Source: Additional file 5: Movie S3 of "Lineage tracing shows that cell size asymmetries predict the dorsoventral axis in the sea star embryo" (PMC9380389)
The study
The authors film early embryos of two sea star species and a sea urchin, measure the volumes of individual blastomeres, and use lineage tracing and micromanipulation to test whether cell size has any relation to the embryonic axes.

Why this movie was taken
It is the live-imaging example for the sea star Patiriella regularis; companion movies show the sea urchin Lytechinus pictus and the sea star Patiria miniata. The embryo is otherwise unmanipulated. Immature oocytes were injected with mRNAs for membrane-bound GFP (mGFP, yellow, cell outlines) and H2A-mCherry (cyan, histone, marks nuclei and chromosomes), kept overnight, then activated and fertilized. Single panel: 3D rendering of a confocal time-lapse (20x objective, 20C) during early cleavage, lateral view, animal side on top. 18 frames; the printed clock runs from 00:00 to 00:51, most likely hours:minutes, so about 3 min per frame. Scale bar 20 µm.

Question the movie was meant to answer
How do the blastomeres divide during early cleavage, and how do their sizes compare with one another and between the animal and vegetal sides?

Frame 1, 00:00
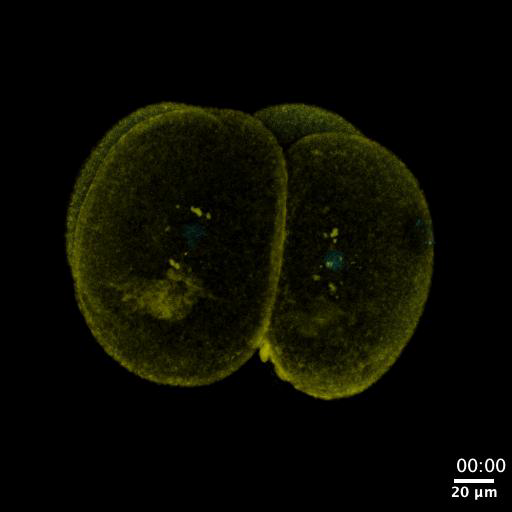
This is a living *Patiriella regularis* embryo at what looks like the four-cell stage, with two blastomeres facing us and two partly hidden behind. Cleavage partitions the large egg without growth between divisions. Each spindle's position and orientation set where the furrow forms, and so the sizes of the daughters. In echinoderms the first two cleavages typically run through the animal-vegetal axis and the third cuts across it, separating animal from vegetal cells. In sea urchins, vegetal cells later divide unequally to make micromeres. The movie asks whether this sea star's blastomeres differ in size, and whether any difference follows that axis.

The cells are between cleavages: membrane GFP outlines complete boundaries with no new furrow, and H2A-mCherry marks compact nuclei near mid-height in both front cells. The histone signal is too faint to tell late interphase from prophase. GFP-rich membrane clusters lie on the animal and vegetal sides of each front nucleus, probably vesicles gathered around separated centrosomes. If so, the spindles are being set up along the animal-vegetal axis, predicting a roughly equatorial third cleavage. The broader membrane patch vegetal to the left nucleus and the small bright bleb in the vegetal cleft are of uncertain origin. The nearly central nuclei do not yet reveal how equal the division will be.

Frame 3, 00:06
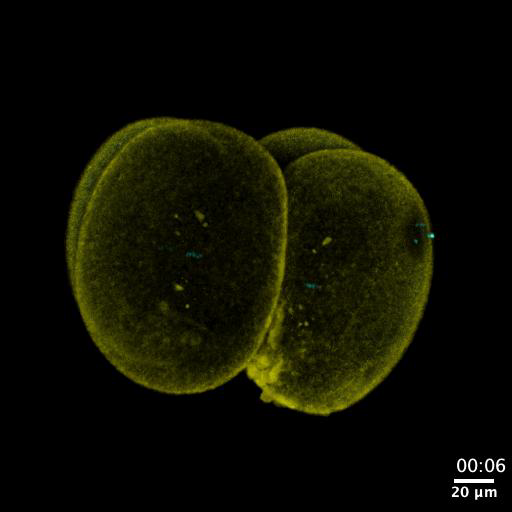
Both front blastomeres have entered mitosis and aligned their chromosomes at metaphase. By 00:03 the diffuse H2A-mCherry signal had nearly vanished, probably because nuclear envelope breakdown released unbound histone. By 00:06 it marks thin plates lying across the animal-vegetal axis. The starting nuclei were therefore probably in late prophase. A fainter streak beside the left plate may be a hidden blastomere's chromosomes.

The mGFP clusters have moved apart, from roughly 28 to 38 µm in the left cell, with the plate about midway between them. This supports the idea that they mark spindle poles, with the spindle elongating along the animal-vegetal axis. Both plates sit close to mid-height, so the coming furrows should give daughters of similar size, within the limits of a projected view.

The membrane patch in the left cell has largely dispersed. At the vegetal end of the contact, the cells have separated slightly and ruffled membrane has spread, perhaps surplus from the previous cleavage. No new furrow is visible.

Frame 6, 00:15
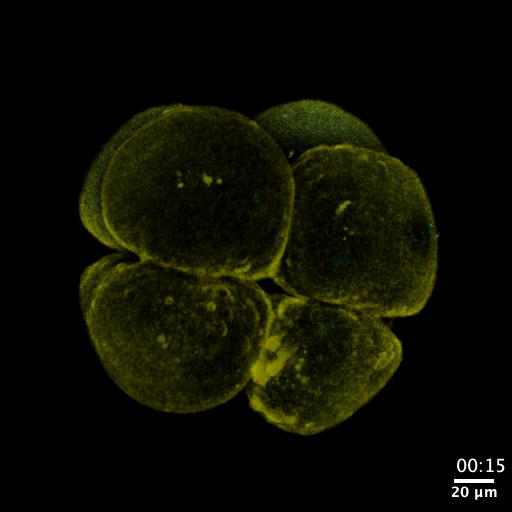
The blastomeres have completed anaphase and cleaved across the animal-vegetal axis, giving animal and vegetal daughters. Anaphase probably began by 00:09, when the left front cell's H2A-mCherry plate had become two very faint bars about 4 µm apart. The presumed spindle-pole clusters in that cell spread from about 37 to 46 to 60 µm between 00:06 and 00:12, suggesting spindle elongation. By 00:12, two faint chromosome masses lie about 24 µm apart in the right cell. No clear furrow is visible then, yet both front cells look partitioned by 00:15. Actomyosin contraction probably drove this fast ingression, although final abscission cannot be judged. The left rear cell is also notched, so division is nearly synchronous and the embryo is probably at the eight-cell stage.

The furrows lie slightly vegetal of mid-height, and the vegetal daughters look smaller, especially on the right. This tempers the earlier prediction of similar sizes, but still-changing shapes and projection prevent volume comparison.

The daughters have rounded, opening a small gap where the four front cells meet. Folds and rings of mGFP membrane near the new furrows may be surplus or newly added surface.

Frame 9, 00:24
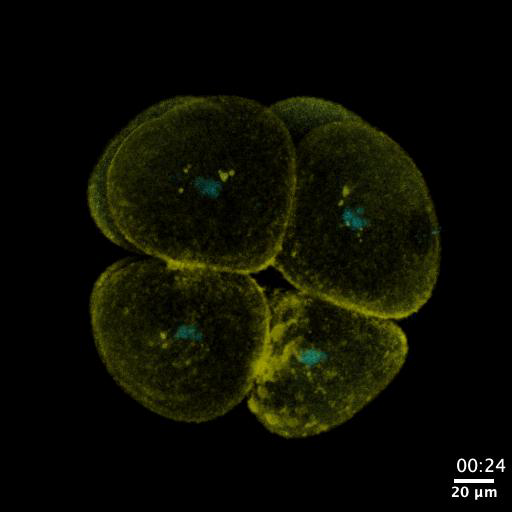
The daughters have left mitosis and are rebuilding interphase nuclei. H2A-mCherry is barely visible at 00:15, but it concentrates in all four front cells and brightens through 00:24, probably as nuclear envelopes re-form and import histone. The lobed outlines fit karyomeres, the chromosome-containing vesicles that fuse into one nucleus in other echinoderm embryos. Between 00:15 and 00:18, the right pair's chromatin moved away from the new division plane, about 14 µm in the animal cell and 11 µm in the vegetal one, probably drawn toward aster centres by dynein.

In the left animal cell, two mGFP clusters flank the nucleus and spread from about 16 to 22 µm apart, roughly perpendicular to the last spindle. If they still mark centrosomes, the next spindle is already being set up, favouring a meridional division there.

The cells relax against their neighbours, and the left vegetal cell's folds largely smooth out. The vegetal cells still look somewhat smaller, so transient cleavage shape is a less likely explanation, but volumes remain unmeasured.

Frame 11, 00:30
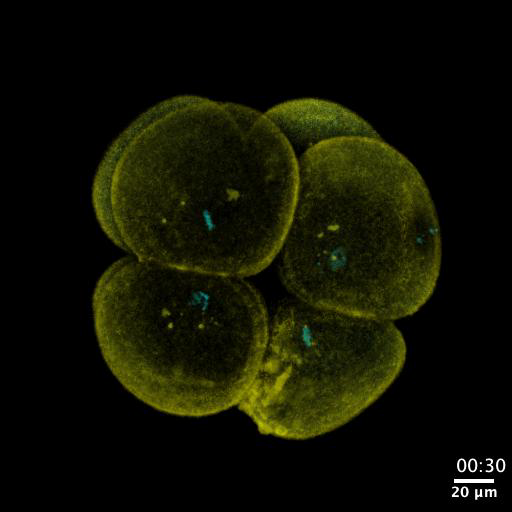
The front cells have re-entered mitosis, about 24 minutes after the last metaphase, as expected of rapid cleavage cycles. By 00:27, H2A-mCherry resolves into clumps and threads, indicating prometaphase after probable nuclear envelope breakdown. By 00:30, the left animal and right vegetal cells show compact plates seen edge-on. The right animal cell's chromosomes form a ring, probably a plate viewed along its spindle, while the left vegetal cell is less aligned.

The edge-on plates lie nearly along the animal-vegetal axis, so their spindles run across it. This supports meridional fourth cleavage in both tiers. The chromosomes shifted about 10-20 µm toward the animal-vegetal boundary, perhaps carried by astral forces. The visible vegetal cells therefore show no sign of the vegetal spindle displacement that makes sea urchin micromeres. In the left animal cell, the mGFP clusters are offset from the plate, so they are only approximate pole markers.

The widening central gap fits mitotic rounding. No new furrow is evident, and the vegetal cells still look somewhat smaller.

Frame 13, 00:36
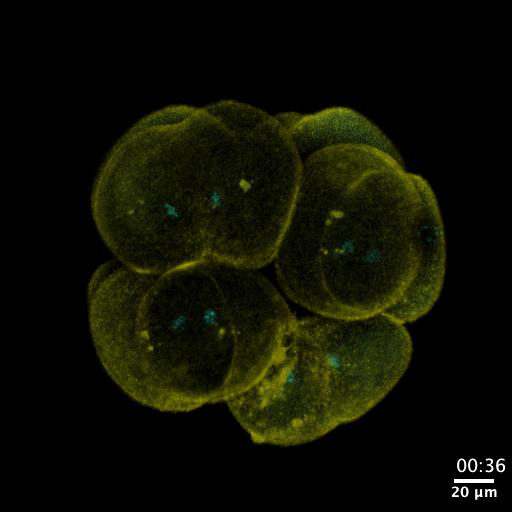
The front blastomeres have separated their chromosomes and begun fourth cleavage, with furrows running roughly along the animal-vegetal axis in both tiers. In the left animal and right vegetal cells, H2A-mCherry masses lie about 7-10 µm apart at 00:33 and 23 µm at 00:36. The mGFP clusters flanking the chromatin spread from about 37 to 58 µm in the left animal cell and from about 17 to 37 µm in the left vegetal one since 00:30, consistent with spindle elongation.

The left animal cell is pinched on its animal and vegetal sides; the right vegetal furrow is shallower. The other two cells each show two chromosome masses only about 14-16 µm apart in projection, and curved membranes inside their outlines suggest that their daughters overlap along our line of sight. This supports the end-on reading of the right animal plate; the left vegetal plate, called less aligned, was probably also tilted.

Chromatin has moved back from the tier boundary in all four cells, roughly 6-10 µm in the animal cells and 8-15 µm in the vegetal ones, so its earlier shift was transient. The central gap is shrinking as the dividing left vegetal cell bulges across it. Neither visible vegetal cell is pinching off a micromere-like bud. Incomplete furrows and projection still prevent judging whether sisters are equal.

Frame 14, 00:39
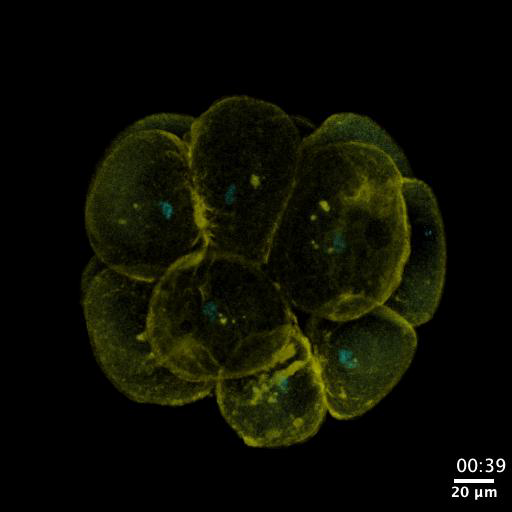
The front blastomeres have carried fourth cleavage through, giving animal and vegetal daughters within each tier, so the embryo is probably at about 16 cells. In the left animal and right vegetal cells, whose daughters lie side by side, the sister H2A-mCherry masses have moved from about 23 to 33 µm apart and still look compact, as in telophase. Membrane now partitions both cells completely in this view, though abscission cannot be judged. GFP-rich ruffles and fine projections line the left animal furrow, probably surplus or newly added membrane.

In the other two front cells, only the nearer chromatin mass remains evident; its sister is probably deeper and hidden. This fits spindles tilted along our line of sight. The near left vegetal daughter now meets both left animal sisters and the right animal cell, so the central gap that opened in mitosis is reduced to small chinks.

The right vegetal daughters look similar in size, as do the left animal pair, and no visible vegetal division produced a micromere-like cell. The right vegetal daughters still look smaller than the left animal pair, but this is projected area, not volume.

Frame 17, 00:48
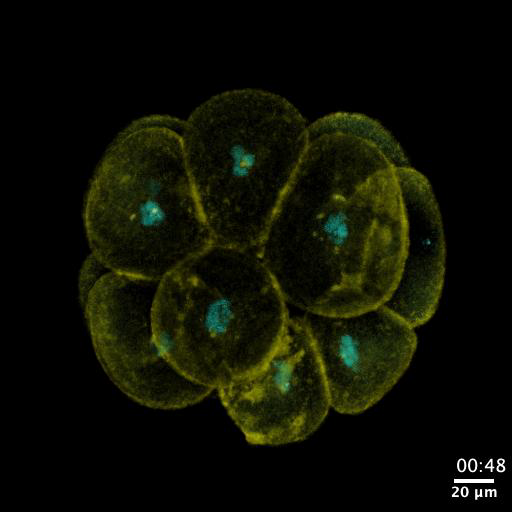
The blastomeres have left mitosis and are rebuilding interphase nuclei, 18 minutes after fourth-cleavage metaphase, matching the state at 00:24 after the previous one. H2A-mCherry masses enlarge and brighten, probably through nuclear envelope re-formation and histone import; the lobed nucleus in the upper left animal daughter again suggests fusing karyomeres. A fainter nucleus brightens behind the edge of the near left vegetal daughter from 00:45, probably the hidden sister's, as expected if that division ran along our line of sight.

The left animal sisters' chromatin moves apart from about 33 to 52 µm by 00:45, then stops with each nucleus near its cell's centre, as expected if dynein-driven aster centring carried it. The right vegetal pair's separation barely changes, at about 36 µm. The furrow ruffles smooth out between the left animal sisters as they flatten together, while membrane folds persist in the lower right vegetal daughter and across the right animal cell.

No micromere-like cell is visible. The near left vegetal daughter, about 67 µm across, covers as much area as each left animal sister (about 3,400 µm²), the near right animal daughter covers more (4,700), and the right vegetal sisters each show only about 2,000. Projected size at this stage therefore does not simply follow tier, although overlap and projection still prevent volume comparison.

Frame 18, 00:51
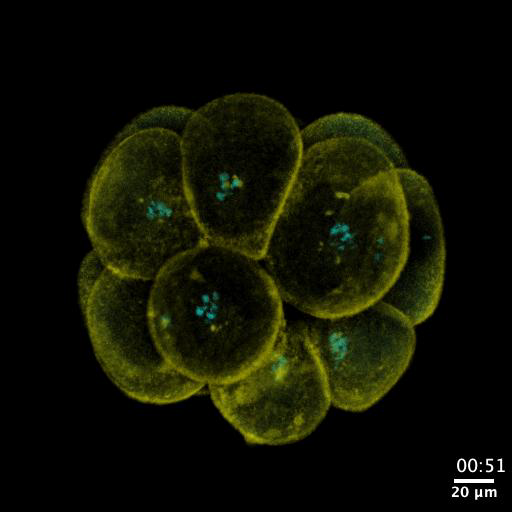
The front blastomeres are entering the next mitosis, leading to fifth cleavage, after only a brief interphase. In the three front animal cells and the near left vegetal cell, the H2A-mCherry nuclei have broken up into separate clumps, as in prometaphase at 00:27, probably because envelope breakdown released free histone and left condensed chromosomes. That 24-minute interval matches the previous metaphase-to-metaphase time. Fainter clumps also show through the right animal cell, probably from its hidden sister, so deeper cells are in step. The right vegetal nuclei remain more cohesive, perhaps a few minutes behind.

Chromosomes again shift toward the tier boundary, by about 14 µm in the upper left animal daughter and 5-7 µm in the visible vegetal cells, partly repeating the pre-metaphase movement seen before fourth cleavage. In the other two front animal cells they moved only about 4 µm, with no consistent direction. No plates have formed, so the next division planes cannot be predicted.

Mitotic rounding probably smooths the membrane folds in the right animal and lower vegetal cells. The movie ends with no micromere-like cell in view and large cells in both tiers. Apparent size differences do not follow the animal-vegetal axis consistently, but measured volumes are needed to settle this.

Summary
The cleaving embryo partitions the egg without growth: each spindle's orientation and position set the next furrow, and so the daughters' sizes. At 00:00 four blastomeres were probably in late prophase. By 00:06 the two front cells had metaphase plates lying across the animal-vegetal axis, anaphase had probably begun by 00:09, and by 00:15 third cleavage had separated animal from vegetal daughters. H2A-mCherry then concentrated into lobed nuclei until 00:24, and chromosomes condensed again at 00:27. The next spindles turned across the axis. Plates formed around 00:30, chromosomes separated by 00:33-00:36, and by 00:39 fourth cleavage had divided both tiers meridionally, giving probably 16 cells. The tilted spindles of two front cells placed one sister behind the other. Nuclei re-formed by 00:48, and most visible front cells reached prometaphase by 00:51. The cycle took about 24 minutes and was nearly synchronous. Cells rounded in mitosis, widening the gap between the four front cells until 00:33, and flattened against neighbours afterwards; the near left vegetal daughter then covered most of that gap. mGFP-rich folds appeared near new furrows and later mostly smoothed out.

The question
The movie answers the division pattern clearly for the front cells, but the size question only partly. Third cleavage was roughly equatorial (00:09-00:15) and fourth was meridional in both tiers (00:30-00:39), with no micromere-like cell in view. In the companion sea urchin, small vegetal cells are visible from a similar side view at that stage, so such cells could have been seen here if they faced us; sea stars are reported to divide symmetrically from 8 to 16 cells (PMC6706577). At 00:24 the vegetal cells covered about 0.87 (left) and 0.70 (right) of their animal sisters' projected area. At 00:48 the right vegetal sisters (about 2,000 µm² each) still looked smallest, but the near left vegetal cell (3,450) equalled the left animal pair (3,400), and the near right animal cell was largest (4,700). Visible sizes therefore vary without a consistent animal-vegetal rule; in the companion *Patiria miniata* embryo the vegetal front cells look at least as large as the animal ones. Hidden cells, overlap and projection mean segmented volumes from several embryos are needed.

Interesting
1. Chromosomes shifted 13-20 µm toward the animal-vegetal boundary before metaphase at 00:30, mostly as nuclei broke down by 00:27, and returned partway in anaphase. By 00:51 the shift recurred in only some cells. The *P. miniata* movie shows the same inward shift of 7-10 µm in all four front cells; in the urchin movie it is about 5 µm, mainly toward the neighbour in the same tier. Asters or contact-dependent cortical cues might pull them. I am fairly sure of the movement in projection, but not of its cause. Test by tracking centrosomes in 3D, inhibiting dynein, and isolating blastomeres.

2. mGFP clusters flank the chromatin and separate during anaphase, so they may be endosomes or Golgi near spindle poles. In the left animal cell at 00:30-00:39, one sister received a large cluster and the other small puncta, perhaps reflecting unequal centrosomes or chance. In the right animal cell, both visible groups stayed beside the nearer nucleus, so they are not strict pole markers. I am moderately sure of the pole association, less of the inequality. Test with centrosome, Rab11 and Golgi markers across many divisions.

3. An mGFP-rich patch began in the vegetal cleft, and similar membrane marked the right vegetal lineage until 00:51. It could be surplus membrane or an inherited cortical domain; sea urchin vegetal cells inherit a Dishevelled-rich one (PMC3827468). The enrichment is clear, but its continuity and importance are uncertain. Test by photoconverting the patch, co-imaging Dishevelled, and checking other embryos.

